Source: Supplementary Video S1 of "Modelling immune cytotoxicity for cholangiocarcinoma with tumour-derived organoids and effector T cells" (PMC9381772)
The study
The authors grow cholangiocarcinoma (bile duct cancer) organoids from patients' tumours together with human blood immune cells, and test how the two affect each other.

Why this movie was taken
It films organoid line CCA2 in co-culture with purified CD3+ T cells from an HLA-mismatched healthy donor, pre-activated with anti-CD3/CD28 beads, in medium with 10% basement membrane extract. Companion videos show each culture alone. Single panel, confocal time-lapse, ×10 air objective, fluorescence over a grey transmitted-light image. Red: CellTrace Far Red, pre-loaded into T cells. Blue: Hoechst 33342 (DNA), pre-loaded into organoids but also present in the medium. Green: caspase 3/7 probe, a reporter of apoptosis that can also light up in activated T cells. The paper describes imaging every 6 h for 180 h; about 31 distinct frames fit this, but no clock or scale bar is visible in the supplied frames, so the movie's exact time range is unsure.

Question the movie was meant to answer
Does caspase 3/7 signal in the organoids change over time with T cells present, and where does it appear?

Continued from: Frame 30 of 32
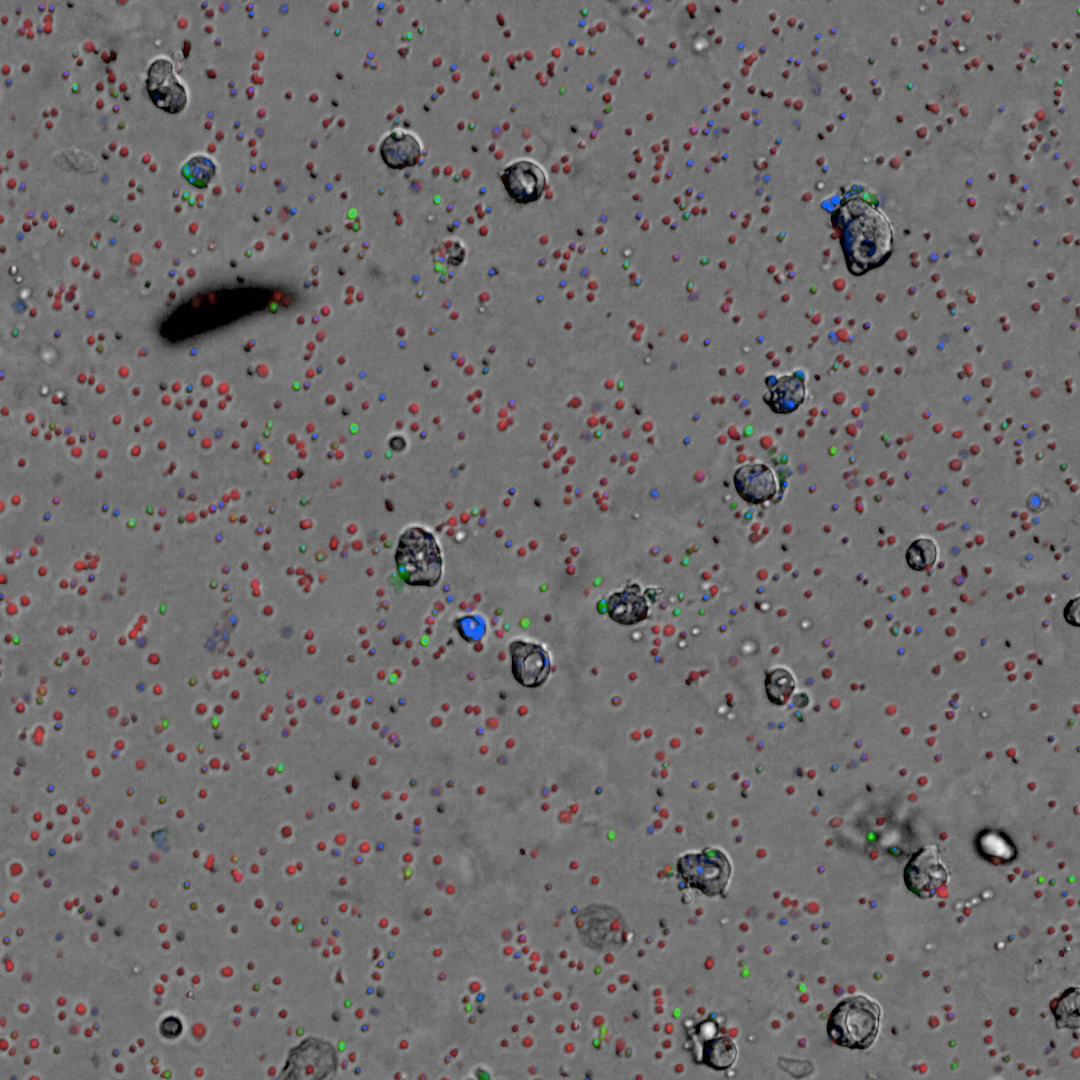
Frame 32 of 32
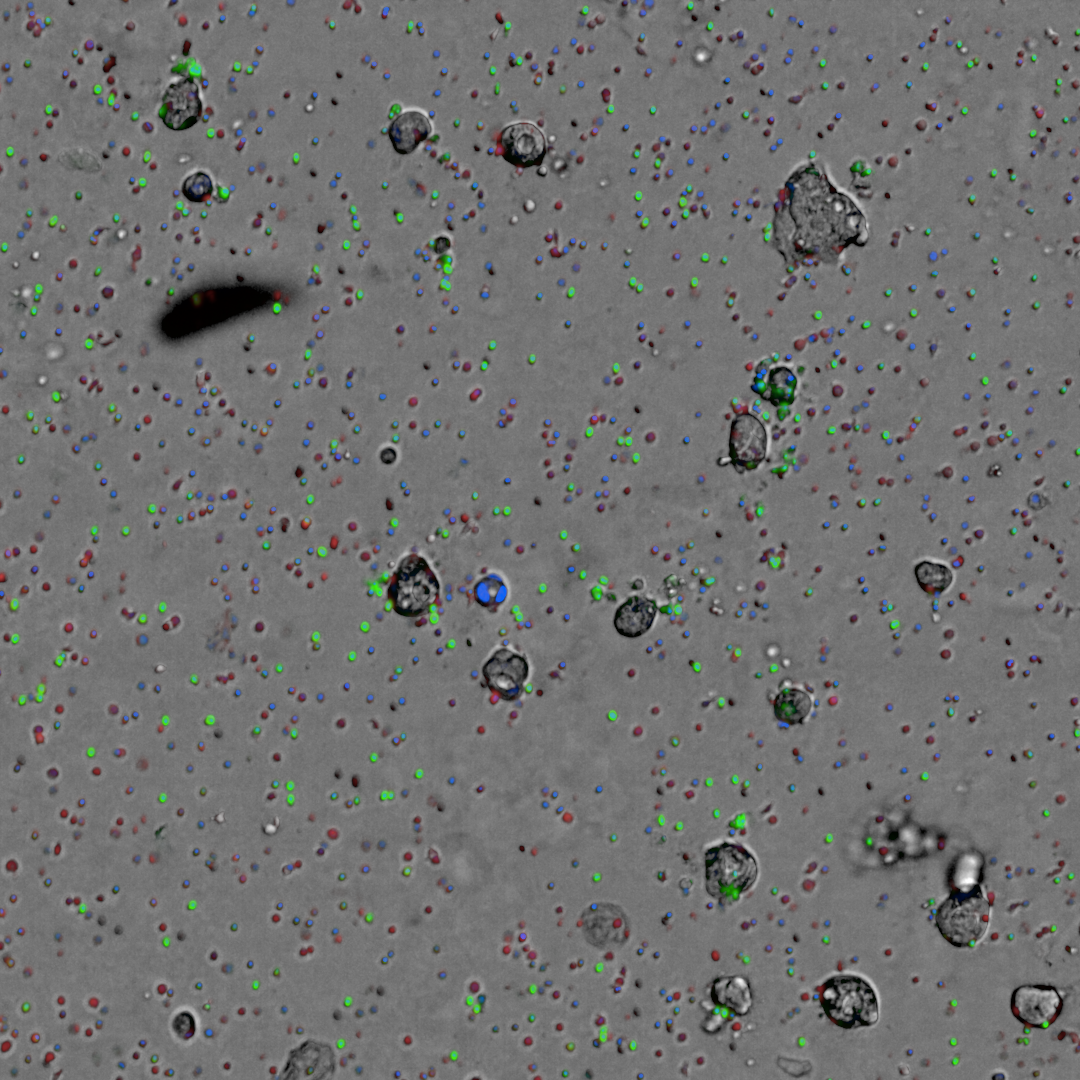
The T cells and epithelium are diverging: caspase activation spreads through the free T cells while most organoids stay cohesive and mechanically active. In an organoid-poor part of the field, caspase-positive cells rise from about 15 to 55 over these 12 h and CellTrace-bright ones fall from about 174 to 100, with no rise in the total number of labelled cells. Death with dye loss therefore explains this better than division diluting the dye. T cells filmed alone change in the same way, so the organoids are not the cause.

The largest organoid spreads into a flat, angular sheet and loses its lumen by frame 31, without widespread caspase signal. Active epithelial spreading, perhaps after the cyst opened, therefore fits better than apoptosis. Others also shift and reshape: the one below the Hoechst-bright body turns angular, then rounds again, and a lower-right pair moves closer. Hoechst fades in most organoids but stays strong in that body; organoids filmed alone lose Hoechst too, so dilution or efflux is likelier than T-cell damage.

The upper member of the central-right pair is the exception, blebbing and shrinking amid caspase-positive cells as its neighbour comes close. As this is early time, it was being damaged before it joined its neighbour, so the single remnant of frame 5 is not the product of fusion alone. The inert lower-centre body is unchanged.

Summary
The clip starts about a day into the experiment: frames 1–27 run from about 24 to 180 h, frame 28 repeats frame 27, and frames 29–32 are the first 0–18 h. Both companion films run in order and show the same time-locked display changes, which supports this. Times assume 6 h per frame.

Over the first day, activated T cells gather at organoid edges, and many free cells become Hoechst- and then caspase-positive. The epithelia stay mostly cohesive, moving, spreading and fusing until about 48 h (frame 5). By about 72–90 h (frames 9–12), caspase-positive cells crowd the rims, signal appears within the epithelium, and smooth borders and lumens fail. Small surviving units switch on caspase one by one until about 150 h (frame 22), and one more possibly by 180 h (frame 27), while the large masses plateau. Contact-delivered killing, by granzymes or death receptors, probably drives this, perhaps with cytokines. A lower-centre body stays inert throughout and was probably non-viable.

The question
Yes: caspase signal at the organoids rises strongly with T cells present. Caspase-bright signal fills under 1% of the area of organoids plus attached cells at 0 h, about 5% at 24 h, 10% at 48 h, 17% at 72 h and roughly 40% by 160–180 h; part of the step at 90 h is a display change. It generally starts at contact sites and spreads inward. A two- or three-cell unit lit up within one interval of a T-cell-sized body touching it (frames 5–6).

Organoids filmed alone stay cohesive and grow several-fold, with about 1% caspase-bright area at 90 h and 4% at 180 h. The two films' displays differ, but the lost borders do not depend on display, so most of the damage needs T cells. This is one field per condition, and attached T cells also carry the signal, so its epithelial share is unknown.

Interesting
Organoids approach and fuse while T cells gather (frames 32, 1 and 5). Two neighbours also appear to merge in the organoid-only film, so T cells may not be needed. Active migration, growth into contact or matrix pulling could explain it. Track organoids and matrix beads with and without T cells, and inhibit myosin II.

T cells fail as an attacking force. Free cells become caspase-positive before most organoids, over three-quarters of the caspase-positive ones stay in place from one frame to the next, and caspase-negative bodies found in new positions fall from about a quarter (frame 13) to about 2% (frames 24–25). T cells alone follow the same course, so organoids are not required. The killing plateau may therefore reflect lost T cells as well as lost targets. The timing is clear; the cause (handling, overstimulation, fratricide or exhausted medium) is not. Test with annexin V, a membrane-impermeant dye, Fas blockade, and fresh T cells added at about 140 h.

One small cyst keeps bright Hoechst while most organoids lose theirs. Part of it probably dies at about 84 h (frame 11), but the rest stays mostly caspase-poor until at least frame 25. Cells there may divide slowly, export little dye, or carry less HLA or more anti-apoptotic protein. Retention is clear; a link with survival is speculative, from one body. Test many organoids with a nuclear division reporter, ABCG2 inhibition (ABCG2 exports Hoechst, PMC5381900), and HLA and BCL-2-family staining.

